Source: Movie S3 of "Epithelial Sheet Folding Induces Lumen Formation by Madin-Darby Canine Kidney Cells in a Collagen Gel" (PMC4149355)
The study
The authors grow sheets of Madin-Darby canine kidney (MDCK) epithelial cells on a soft collagen type I gel, cover them with a second layer of collagen gel, and film how the cells behave. They also test the roles of integrin-β1, Rac1, ROCK, cell polarity and substrate rigidity.

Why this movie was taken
It is one of a set in which sheets were cut into chosen outlines with a micromanipulator before the overlay; here the outline is the letter L. No inhibitor is mentioned for this movie. It is a single greyscale panel with no fluorescent marker, consistent with the phase-contrast time-lapse (10× objective, 37°C) in the methods. Observation started immediately after the overlay. The methods give one image every 5 min; the caption says 1 s of video is 30 min of real time. No clock or scale bar is visible in the two frames seen.

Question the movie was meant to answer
What do the cells, edges and overall outline of a sheet cut into a chosen shape do over time after it is covered with collagen gel?

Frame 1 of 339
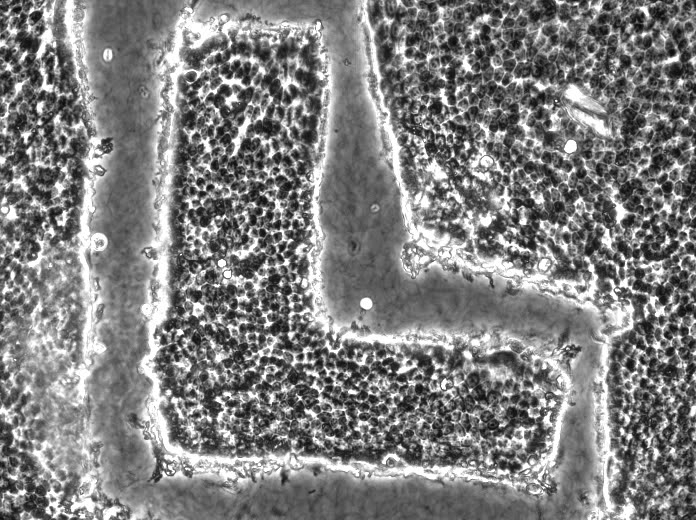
MDCK cells are kidney tubule epithelium. In a sheet they bind their neighbours through cadherin junctions, seal the layer with tight junctions, and keep a free apical surface opposite a basal surface that grips collagen through integrins such as integrin-β1. The overlay removes that asymmetry, because the apical face now also meets collagen. In earlier overlay work, MDCK monolayers responded by losing their original polarity and rearranging into structures enclosing a lumen. This movie asks how a sheet with free edges responds, and whether its cut outline guides the outcome. The L is a useful test because it has two arms, several outer corners and one inner corner, where edge forces may act differently.

At this moment the sheet is still essentially as it was cut. Its cells form a dense cobblestone of small polygons across both arms, as do those of the surrounding sheets, which also have fresh edges facing the bare gel. The margins are abrupt, with no broad lamellipodia or migrating cells in the gaps. Bright, ragged borders with rounded cells and scraps probably reflect cutting damage and loosened or slightly lifted edges, though phase halo exaggerates their thickness. A single frame cannot show whether the edges are already moving.

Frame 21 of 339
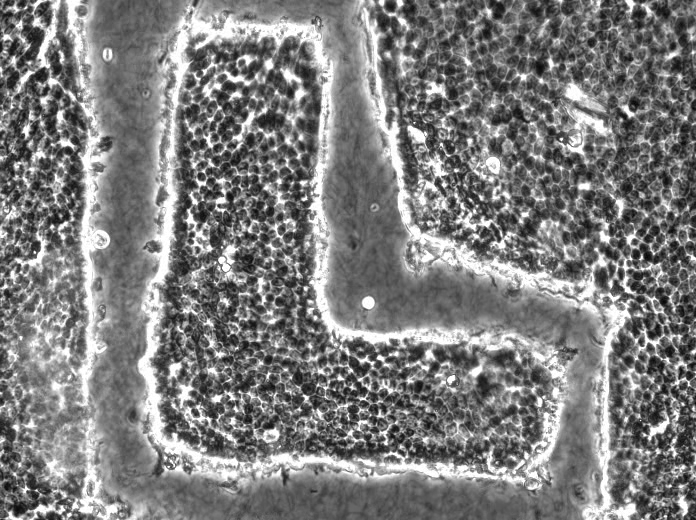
The sheet stays in place and tidies its margins rather than spreading. Over roughly 45 minutes, no lamellipodia or leader cells enter the bare gel, and the L keeps its outline and nearly all its width. The file repeats images, so if one was taken every 5 min, a frame is worth about 2 min. Uncovered MDCK wounds close by groups of cells crawling into the gap over hours (PMC3053312), so this interval alone is too short to show that the overlay has suppressed crawling.

The edge does remodel locally. The ragged inner corner becomes a smooth curve, and the margin beside it becomes a more continuous bright band. Tension along the border cells, probably from actomyosin, could smooth it this way, and the cells there may be thickening or beginning to curl. Phase halo cannot separate those options, and shedding of damaged cells could contribute.

Inside, the cobblestone persists, but cell outlines shift and bright patches open near the outer corner. The cells are therefore adjusting shape and packing while remaining a cohesive sheet. Whether they have begun to change polarity cannot be seen without markers.

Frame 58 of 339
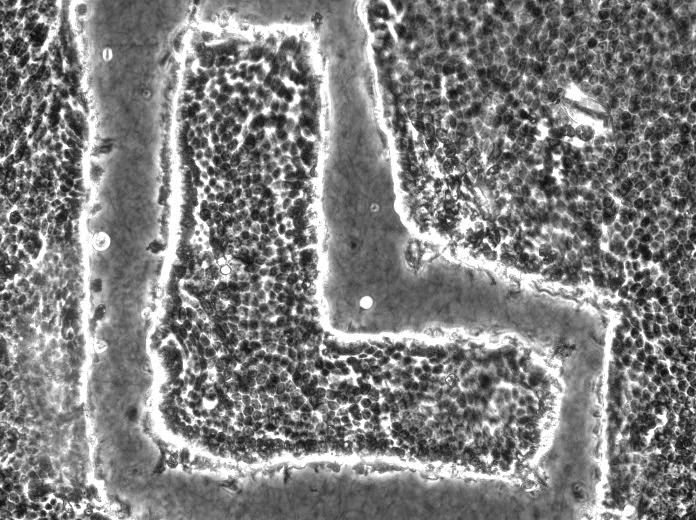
The edge cells now seem to be lifting and turning back over the sheet, which would be the start of folding. Over a little more than an hour, a dense, dark strip of cells forms just inside the margin, bounded inwardly by a new bright line. This line emerges beside the inner corner and along the outer heel of the L about midway through the interval, then sharpens. Some cells near the heel lie stretched along it. A rolled rim with a second layer advancing inward would look like this. In a side view of another covered MDCK sheet from this study (Movie S2), the edge has rolled up over the layer by about 3 h, which supports that reading, though marginal crowding cannot be excluded here.

The outer outline retreats by less than a cell width and no cells crawl into the gaps, so the rim is probably reorganising in place. Integrin-mediated grip of the overlay by the apical face could pull it inward, and apical integrin-β1 has been implicated in the MDCK response to collagen overlay in earlier work (cited in PMC3399788), but this movie cannot test that. The inner corner has become squarer again, so its earlier rounding was not lasting smoothing. Much of the interior remains cobblestone.

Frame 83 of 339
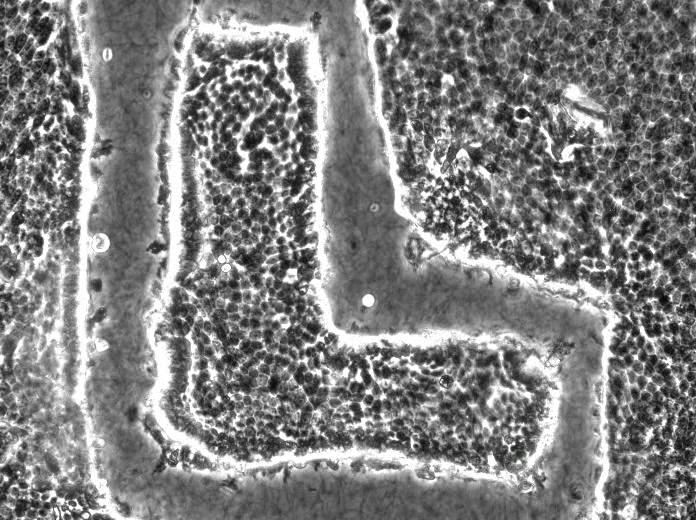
The rim is widening inward while its outer edge holds nearly still, which strengthens the case for folding: edge cells seem to advance back over the sheet as a joined flap. Over about 50 minutes, the dark strip along the L's long outer side broadens and becomes more continuous. Near the heel, a small looped pocket opens into a straight strip with its own inner bright border. A further front starts at the short end, beside its corner with the arm's inner side, so folding begins at several separate places.

Fine striations now cross the strip at right angles to the margin. These are probably cells turned on their sides or elongated in the direction of travel, though collagen aligned by traction could contribute. Progress is uneven: obliquely stretched cells between the two strips lag, perhaps because their neighbours pull on them.

The sheet facing the L's long outer side develops a similar parallel band, so folding appears to be a general response of a covered free edge, not something peculiar to the L. The heel draws in slightly and the inner corner is blunt again, but the interior remains cobblestone, with some bright gaps between cells.

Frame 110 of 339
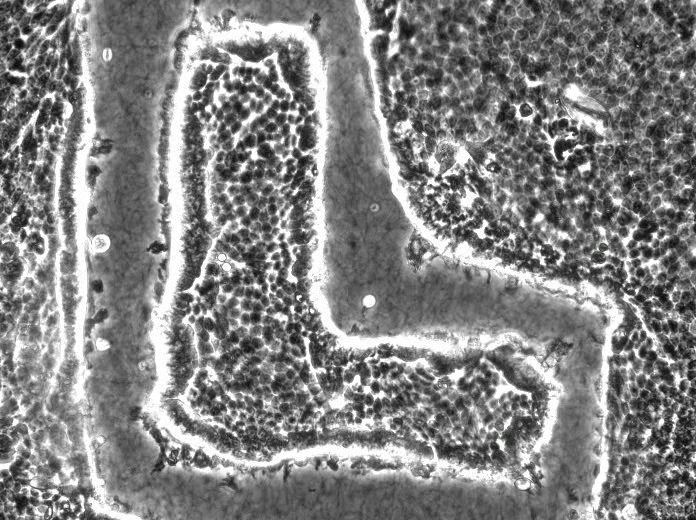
Folding is now recruiting most of the L's perimeter, spreading along the margin more than inward. Over about 50 minutes, the flap on the long outer side lengthens toward both ends while widening by only one or two cells. Inward fronts sharpen at the short end of that arm, then along the sole and at the tip of the foot. Neighbouring edge cells are probably drawn in through their junctions, although separate sites could also be starting independently.

Corners shape the process. At the short end, fronts from adjacent sides meet in oblique points, as expected where converging flaps must crowd. From the inner corner, a bright line extends into the sheet; there, diverging flaps would have to stretch, so it may be a tension-driven crease or a flap edge. The slow stretch above the heel remains a notch, suggesting local resistance.

In the sheet facing the long outer side the band also lengthens, and the blunt corner of the sheet opposite the L's inner corner rounds back slightly. The L's outline otherwise holds, and its uncovered interior remains cobblestone, so remodelling is still concentrated at the edges.

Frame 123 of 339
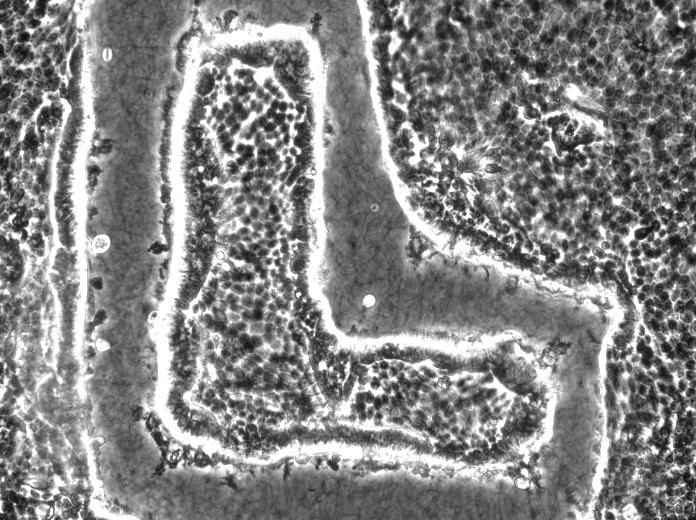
The folding rim now closes around nearly the whole L, and the inner corner shows how it copes with geometry. There, over about half an hour, a second bright border joins the earlier line, and together they bound a dark wedge of cells pointing toward the sole. The earlier line now looks more like a flap edge than a crease: the corner cells probably advance as a tapering tongue, pulled between the two sides.

At the short end, the dark strip thickens and fills both corners, so the flaps seem to merge and the uncovered cobblestone becomes rounder. The arm's inner side, previously slow, gains a broader dark strip. The heel and the sole's margin both draw in slightly, leaving debris behind, as expected if tension pulls their edge cells inward.

Fine streaks fan out ahead of the long outer flap and around a cell cluster in the sheet opposite the inner corner. They may be collagen aligned by traction or cell protrusions, though a slight focus change could make them more visible. The central cells remain cobblestone.

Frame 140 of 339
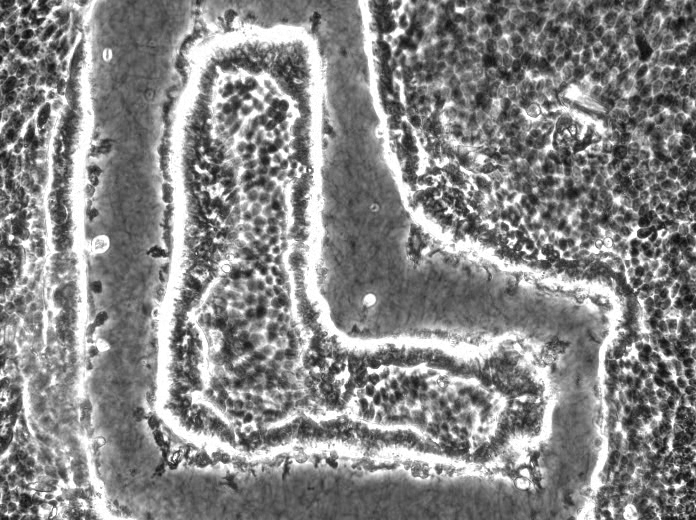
The last slow side of the arm now folds in, leaving the L with an almost continuous double-layered rim. Over about 35 minutes, a bright front appears along the arm's inner side early in the interval, then sharpens and joins downward toward the inner corner. Since it lines up with the flap already formed there, neighbouring edge cells were probably recruited through their junctions.

At the inner corner, the tongue broadens and its tip appears to meet the sole's flap, nearly dividing the uncovered cobblestone into an arm patch and a foot patch. Bright gaps among its cells fit a flap stretched across diverging sides, though loosened contacts are also possible.

The heel gains an oblique front across its corner, and the foot tip gains a broader strip. Meanwhile, the long outer flap becomes patchier, perhaps as its cells rearrange. It advances by nearly two cell widths over its own sheet while the margin behind it hardly moves. The sole's margin draws in by about half a cell, so folding is accompanied by a little local retreat.

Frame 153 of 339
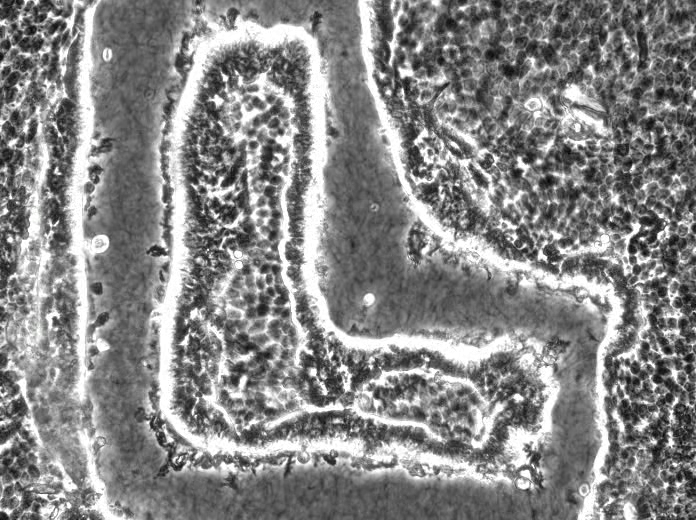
The flaps are now converging, shrinking the L's uncovered middle from both sides. Over about half an hour, the long outer flap advances unevenly and narrows the upper arm's cobblestone to a slim strip, while the opposite flap extends its sharp front almost to the short end. The lagging stretch above the heel starts to catch up: its smooth bright border breaks up as flap cells move past it, and the notch there advances by one to two cell widths. Bright gaps and obliquely stretched cells behind the outer front suggest that this flap is strained but still advances together, although its junctions cannot be seen.

In the foot, the tip's flap moves in and sharpens, leaving a lens-shaped patch. The inner-corner tongue now abuts the sole's flap, but the bright border between them persists, so contact is likelier than fusion.

The neighbouring sheets' flaps also widen. Near one front, long dark streaks appear late, perhaps stretched cells or collagen bundled by traction. The L's outer outline barely changes, so covering still outpaces shrinkage.

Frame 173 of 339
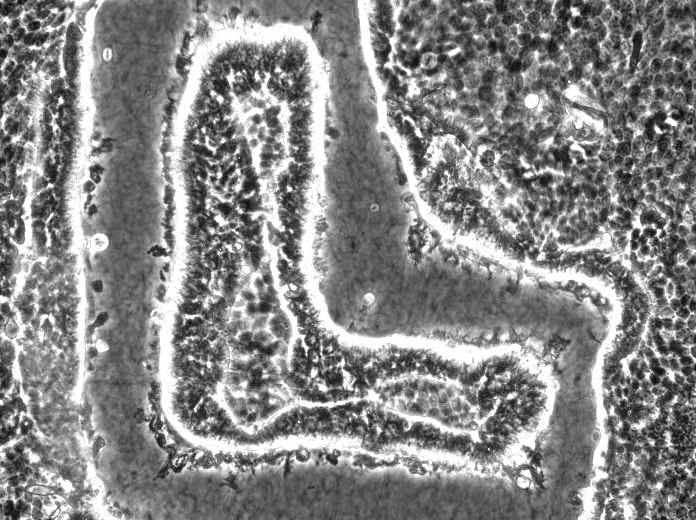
The flaps from opposite sides of the arm have now met along its narrow middle, so most of the L is probably two cell layers thick. Over about 40 minutes, both fronts close in at similar speed where they meet, each covering a little over one cell width. They meet nearer the arm's inner side, because the long outer flap had already travelled farther. The strip of cobblestone between them thins to a few cells, then the two bright fronts merge into one line. Uncovered cells now remain in three patches: the upper arm, the lower arm and the foot.

If the flaps are truly folded, apical faces lie against apical faces while basal faces meet the overlay, an arrangement that could enclose a lumen without each cell reversing polarity. That remains a guess without markers.

At the inner corner, the tongue's front sharpens and continues into its seam with the sole. The persistent seam still indicates abutment, not proven fusion. The stretch above the heel keeps a thin, smooth border, yet it too moves inward by about one cell width or more, keeping pace with the other fronts despite its late start. The foot tip rounds, as expected under edge tension, while the overall L shape persists.

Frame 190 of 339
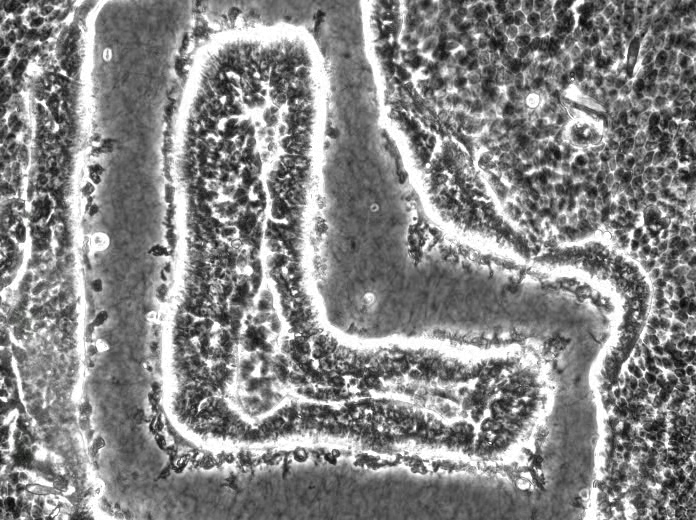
The flaps are now closing over the L like a zipper, with the seam extending both ways from where they first met mid-arm. Over about half an hour it runs steadily down into the lower arm, shortening and narrowing that patch, while the upper-arm patch shrinks to a small remnant with branching bright clefts. Closure may progress this way simply because the gap is narrowest at its tapering ends, though new contacts could also help draw the fronts together.

In the foot, both flaps close on the cobblestone, leaving only a thin sliver. The sole's flap does more of the travelling, about one and a half to two cell widths, while the flap from the inner side moves under one. The stretch above the heel keeps moving inward by about another cell width, so its earlier resistance was a delay rather than a block.

The seams remain bright, so the apposed edges have probably not yet merged into a continuous layer. In the sheet opposite the inner corner, a looped front sharpens and then broadens into an oblique flap. The L's outer outline barely changes.

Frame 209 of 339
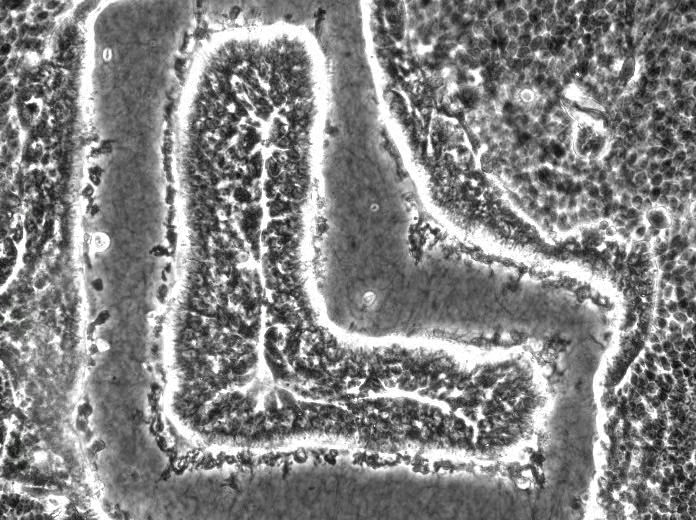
The folding flaps have now covered almost the whole L, about 7 hours after overlay if images are 5 min apart. Over this 40-min interval, the lower-arm patch is squeezed from top and sides into a small triangle, then collapses to a point with bright clefts radiating from it. Those radial clefts fit flap cells crowding as their front shortens; an actomyosin purse-string could help, but traction on the overlay would also bring them together. The foot's sliver closes to a seam too, and the slow front above the heel disappears into the closure.

The cut outline and the start times have together set where the flaps meet. The seam bends with the L and branches toward the ends and heel. It runs midway along the foot, but in the arm it lies about five-eighths of the way across, nearer the inner side. That fits fronts moving at broadly similar rates, roughly one cell width per half hour, with the arm's inner side starting about two hours later. The seam stays bright, so cell fusion into a continuous layer remains unproven.

In the sheet opposite the inner corner, the lagging notch between two flaps moves inward and their fronts become nearly continuous, probably through pulling by neighbours. The L's outer outline barely changes.

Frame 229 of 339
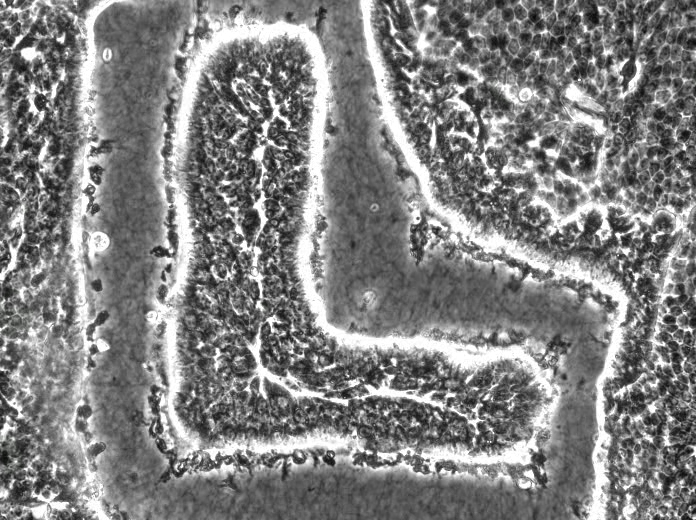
The L has finished most of its folding and is now knitting its closure together, while the larger sheet opposite the inner corner, with more ground to cover, keeps folding. Over about 45 minutes, the L's mid-arm seam changes from a nearly continuous bright line into a thinner, beaded one with cells crowding against it. Cells are probably making contact across it, which is the first sign here that apposed edges may be joining, though a gap sinking out of focus could look similar. The seam stays bright at the heel and along the foot, where the last radiating clefts shorten towards a node.

The outline also begins to relax. The heel, drawn in and rounded during folding, moves back out by about half a cell and becomes squarer, while the foot tip stays rounded. Closing the free edges may have released part of the inward pull, or the thickening layer may push outward.

In the larger sheet, the flap advances steadily but its smooth front breaks into scalloped lobes of clustered cells, probably because some groups pull ahead of others. A dark cell cluster farther inside, beside debris, also enlarges and gains bright, clefted borders. An internal defect may therefore supply a second free edge where folding can begin, but local cell piling is equally possible.

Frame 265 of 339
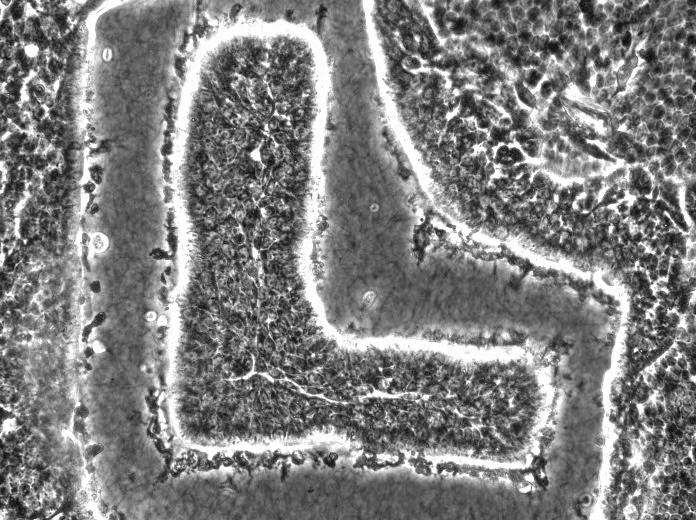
The L has passed from closing to maturing: over about 80 minutes, the met flaps join into what looks like a continuous upper layer. The radiating clefts at the heel go first, then the mid-arm seam fades into finely packed cells, and finally the foot-tip clefts shrink to remnants. Losing the seam along most of its length strengthens the case that cells are making junctions across it, although only markers could prove this. A bright spot in the upper arm and a thinning line from heel to foot remain, so joining is piecemeal.

The straight sides hold, but the foot tip, rounded until now, squares off as its lower corner moves back out by about a cell width toward the debris left at the cut. With no free edge left, inward pull probably falls, so the double layer can relax or thicken into its corners.

The larger sheet is still folding. Its front bows around a shrinking lens of cobblestone beside the debris, while large spindle-shaped cells stretch at the leading edge, probably under traction. The dark cluster narrows into a spindle instead of spreading, which weakens my idea that it was a second folding site; it may be strained or anchored tissue.

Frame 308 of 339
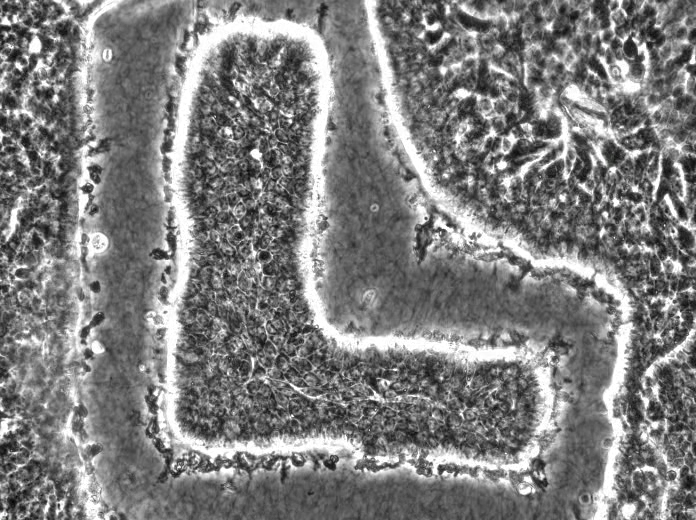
The larger sheet now closes locally the way the L did, while the L quietly matures. Over about 85 minutes, its flap squeezes its lens of cobblestone to a slit, then gathers into bright clefts radiating from a node beside the debris. The lens closes mostly in the first 50 minutes; afterward the node creeps toward the debris and the clefts lengthen. As at the L's heel, this fits cells crowding as their front shortens, with traction or a purse-string both possible. The debris may hold back or redirect the front. The dark spindle thins along the front and disappears into it, which favours strained tissue over a second folding site. Farther inside, the remaining cobblestone is also being overtaken.

In the L, the mid-arm seam gives way to rounded, closely packed cells, and the heel-to-foot line thins and breaks up, supporting gradual joining across it. The bright spot in the upper arm persists, perhaps a small gap or trapped dead cell. The outline stays stable, so the closed L keeps its cut shape without continuing to contract.

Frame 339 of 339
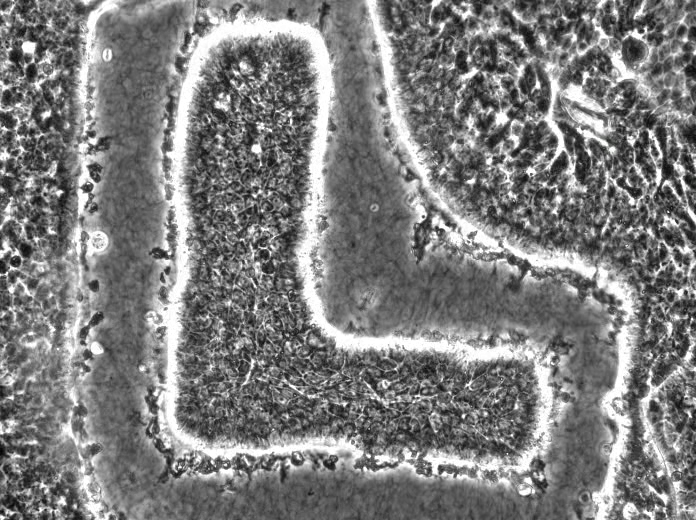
The L has almost finished joining its folded layer, while the larger sheet is still clearing its clefts after about 11.5 hours. Over the last hour or so, the L's heel-to-foot line breaks into short pieces that blend into a fine mesh of cell borders, as expected if cells rearrange and form junctions across it. The bright spot in the upper arm persists, and small bright patches gather near the short end, perhaps fluid pockets or extruded cells.

In the larger sheet, most side clefts beside the debris disappear, and the survivors merge into one thick cleft that extends along it. Elongated cells between them suggest continued tension, with the debris probably acting as an obstacle. Flatter cobblestone farther inside remains uncovered.

The L's margins end only about one to two cell widths inside the cut, and its corners are nearly square again, so its cut edges set where folding began and helped set where the flaps met. The result is probably a closed, L-shaped double layer, but an enclosed lumen and its polarity remain unproven without sections or markers.

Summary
MDCK cells remain joined as a sheet while collagen contacts both their faces. The likely driver is integrin-mediated traction of edge cells on the overlay, passed to neighbours through junctions, but this movie does not test it. The file repeats images, so with one image every 5 min a frame is worth about 2 min and the movie spans about 11.5 h. The L first tidies its cut margins. By about 2 h (frame 58), a dark rim with an inner bright front suggests that edge cells are turning back over the sheet. Folding then recruits most of the perimeter by about 3.6 h (frame 110) and the slow inner side of the arm by 4.7 h. Flaps meet in mid-arm at just under 6 h (frame 173), and the seam extends both ways until the cobblestone is nearly covered at about 7 h (frame 209). From then to the end the seam and its clefts largely fade into a fine mesh, as expected if cells join across them, while the rounded heel and foot tip square off again. The larger sheet opposite the inner corner folds similarly but is still unfinished at the end.

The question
Cells at every side of the L stop short of the bare gel and instead advance inward over their own sheet as coherent flaps, at roughly one cell width per half hour. These meet midway along the foot, but nearer the inner side of the arm, where folding started about two hours later than on the long outer side. They probably join into a closed double layer. The margins draw in by about one to two cell widths, leaving debris near the original cut, and the corners round during folding, then partly recover. The cut shape therefore sets the shape of the final structure.

The movie answers clearly for edges and outline: frames 1, 110, 153, 229 and 339 show the sequence. It answers only partly for cells, because phase contrast cannot prove layering, a lumen, polarity or junctions. A side view of another covered sheet (Movie S2) does show an edge rolling up and travelling over the layer until two layers lie together, which supports the folding reading. With no uncovered control or inhibitor here, the movie cannot establish cause.

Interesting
First, the inner corner sends a broad tongue across the L, splitting the uncovered cells into arm and foot patches (frames 110–153). Flaps diverging from a concave corner must stretch, so tissue tension may shape it. I am confident of the tongue, but not of its cause. Laser cuts across it and sheets with different corner angles would test this.

Second, inward pull seems to ease once the flaps meet: the straight sides hold from frame 229 to 339, while the heel (frames 209–229) and then the foot tip (frames 229–339) move back out toward the cut corners. Loss of free edges may release tension, or thickening of the double layer may fill the corners. I am confident of the squaring, but not of its cause. Traction microscopy, or recutting a closed L, could separate these.

Third, clefts radiate from the last closure points in the L (frame 209) and lie beside debris in the larger sheet (frames 308–339). Crowding behind a shortening front could make them, with debris as an obstacle; a purse-string is also possible. My confidence in the mechanism is low. Live actin and myosin imaging, local ablation and implanted beads would test it.

